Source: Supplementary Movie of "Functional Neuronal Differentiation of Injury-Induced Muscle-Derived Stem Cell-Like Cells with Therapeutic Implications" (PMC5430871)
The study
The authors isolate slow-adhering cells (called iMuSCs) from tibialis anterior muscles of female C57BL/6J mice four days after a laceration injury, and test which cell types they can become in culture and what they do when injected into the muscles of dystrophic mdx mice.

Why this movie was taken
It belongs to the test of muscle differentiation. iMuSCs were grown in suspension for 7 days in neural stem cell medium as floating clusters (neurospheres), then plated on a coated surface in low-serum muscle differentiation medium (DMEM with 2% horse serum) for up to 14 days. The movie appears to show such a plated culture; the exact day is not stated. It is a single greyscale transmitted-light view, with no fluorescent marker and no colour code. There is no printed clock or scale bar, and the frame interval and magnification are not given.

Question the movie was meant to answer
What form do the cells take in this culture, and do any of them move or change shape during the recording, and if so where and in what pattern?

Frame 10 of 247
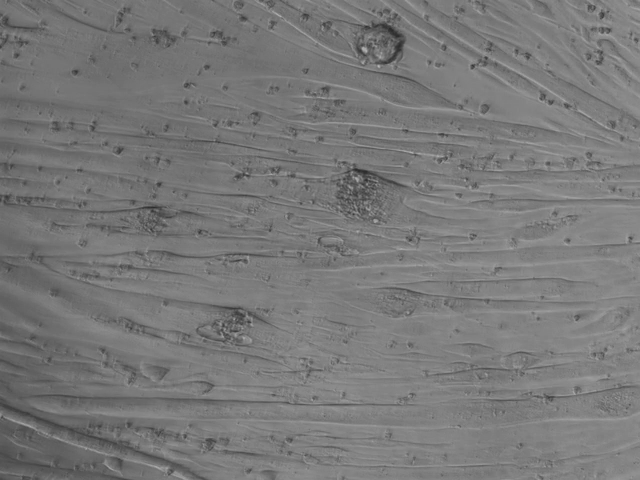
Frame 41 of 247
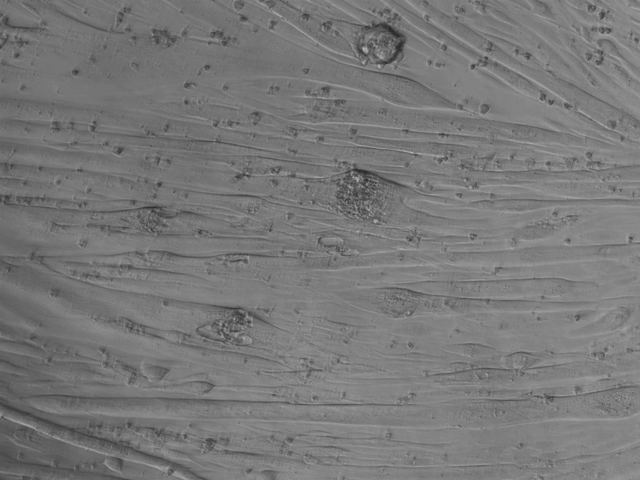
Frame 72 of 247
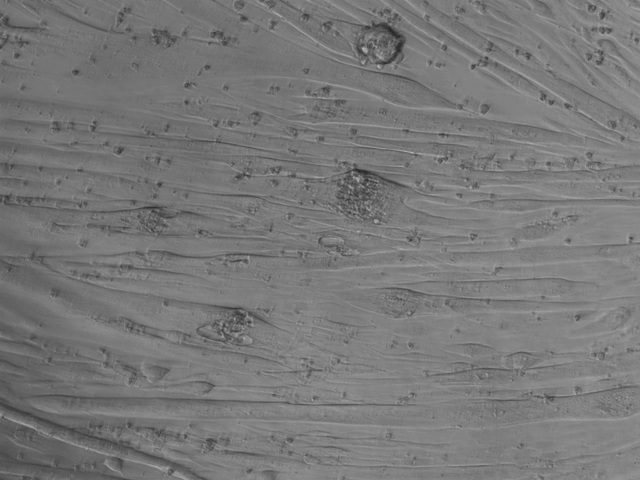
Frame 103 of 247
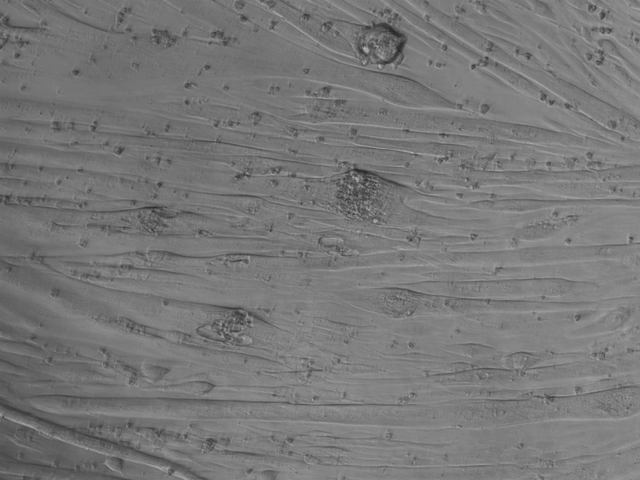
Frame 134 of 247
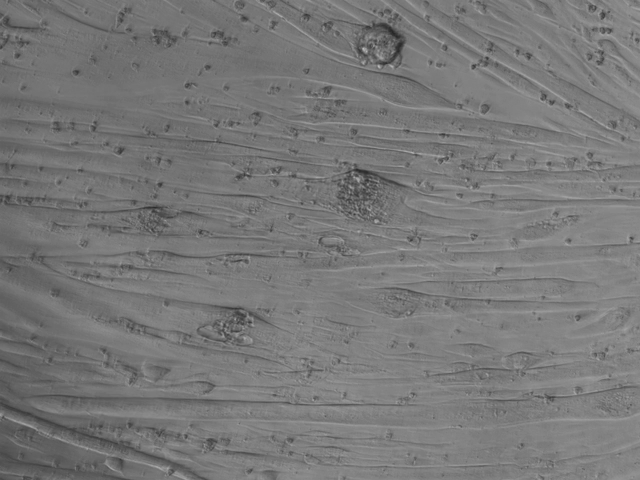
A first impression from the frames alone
Two separated granular regions twitch in the same frames across quiet cells. Seen (notes): from the first resolvable twitch at frame 9 the two regions jerk together in every event, about 8 to 13 times per stretch, while cells between them show no motion and other active cells keep different rhythms. Intervals are irregular, so chance locking of two independent regular pacemakers is unlikely. Known: differentiated myotubes are reported to lose connexin 43, so gap-junction coupling is not the obvious explanation. Inference: both may be parts of one branched or out-of-field myotube, or be joined by a mechanical link, residual gap junctions or a common input. Synchrony is resolved only to one frame.

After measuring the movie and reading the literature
Separate patches of cultured muscle twitch in lockstep
In one film of lab-grown mouse muscle, two dark clumps separated by nearly still tissue twitch together almost every time, along with other strips in the same view, while three other contracting units keep their own rhythms; what links them was not tested.

What cannot be tested comes first. There is one movie of one field, with no label, no drug, no scale and no known frame interval. Nothing here identifies the link between the two clumps.

What is seen is firm. The central clump and the lower-left clump move together with r=0.99 and no frame delay; 89 of 90 twitches coincide, against at most 59 with shuffled intervals. A looser detector shares 95 of 98 and 97 events. In all 91 frames where the centre is contracted, the other clump is displaced too, and the lock is equal in each third of the film. It also holds on the 8 keyframes, which the encoder stores independently. Three other active units in the same frames follow different rhythms, so stage motion and compression are not the cause. If the reader meant the round body at the top as the second clump, the claim fails.

The quiet tissue needs narrowing. On the straight line between the clumps motion is near zero, but compression can hide small movements, and keyframes allow up to about 5% of the central motion. Elsewhere between them, an oval body and tissue left of the centre are locked. The locked set in fact comprises 14 patches, several reaching the left edge.

Three left patches move opposite to the clumps, which suggests local shortening and makes simple dragging unlikely. One left strip moves the same way as the clumps, and the opposed ends are not visibly joined, so this remains an inference.

The best reading is one electrically unified group. One branched myotube and several coupled myotubes are about equally likely. A fork and leftward convergence favour the first. The missing in-field path and distant locked strips favour the second, though compression weakens that evidence. Shared nerve input stays possible, because neurons and receptor clusters occur in these cultures.

The paper reports contraction in about 70% of myotubes but no synchrony in the text, Figs 1-3 or supplements read. Synchrony of mouse myotubes is already published: 9 of 9 aneural cultures on an electrode array became synchronised. Nerve-driven synchrony is known too. What is left is a new instance: one locked group beside three independent units, in this cell type, seen once.

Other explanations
1. Shared nerve input, a motor unit (about 10%). For: neurons and bungarotoxin clusters are shown in such cultures. Against: no axon identified in the movie. Receptor block not run.
2. Passive drag, of one clump by the other or of both by a contractor outside the field (about 8%). For: lag-0 lock and fixed amplitude ratio 0.75. Against: gap still to about 5% of the central motion, displacement falling 0.174 to 0.002 px in 12 px, opposite motion in 3 left patches. The edge sharpness may be exaggerated by block compression. Cutting not possible.
3. Chance locking of two regular pacemakers (<1%): maximum 66 of 97 in surrogates.
4. Codec or stage artefact (<1%): 3 unlocked units in the same frames and the lock holds on keyframes.
5. Slow calcium or diffusing signal (about 1%): expected to lag (inference; scale and frame interval unknown).
Gap junctions versus one cell cannot be separated here.

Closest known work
Nearest, opened: PMC6190753. Aneural primary mouse myotubes on an electrode array became synchronised across the chip in all 9 cultures, propagation about 0.2 m/s; the authors say there may be only a single large unit because innervation is lacking. It cites Nag & Foster 1981 for most myotubes contracting in unison at about 14 days (original PMC1233391 unavailable). Same: spontaneous synchrony among mouse myotubes without added neurons. Left as new: optical evidence, in iMuSC-derived culture, of one locked group beside 3 independent units in a single field.
PMC7599749 (opened): nerve-driven synchronous contractions in human myoblast/rat spinal cord co-culture by day 7, stopped by receptor block; no contraction without neurons.
PMC4661568 (opened): same cell type, contracting multinucleated myotubes with neural-like structures; no synchrony in passages searched.
PMC4672046 (opened): human stem-cell myotubes contracting with neurons; no synchrony in passages searched.
PMC11942180 (opened): muscle-derived beating cardiac myospheres, a different fate.
PMC10427763 (opened): contractility assay, nothing found on synchrony.

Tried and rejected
- Round body as the second clump: unlocked.
- Weak negative relation between round body and centre: not significant, p=0.50.
- Continuous in-field bridge: not found, bottleneck r=0.13, but compression weakens this test.
- All cells between are quiet: rejected; only the straight gap is nearly still.
- Perfectly still gap: narrowed to about 5% of the central motion; keyframes hint at a small opposite motion in gap A, similar to a distant control patch.
- Keyframe pulses or compression as the cause of the lock: rejected.
- Gap box B alone as a quiet control: rejected, it borders moving tissue.

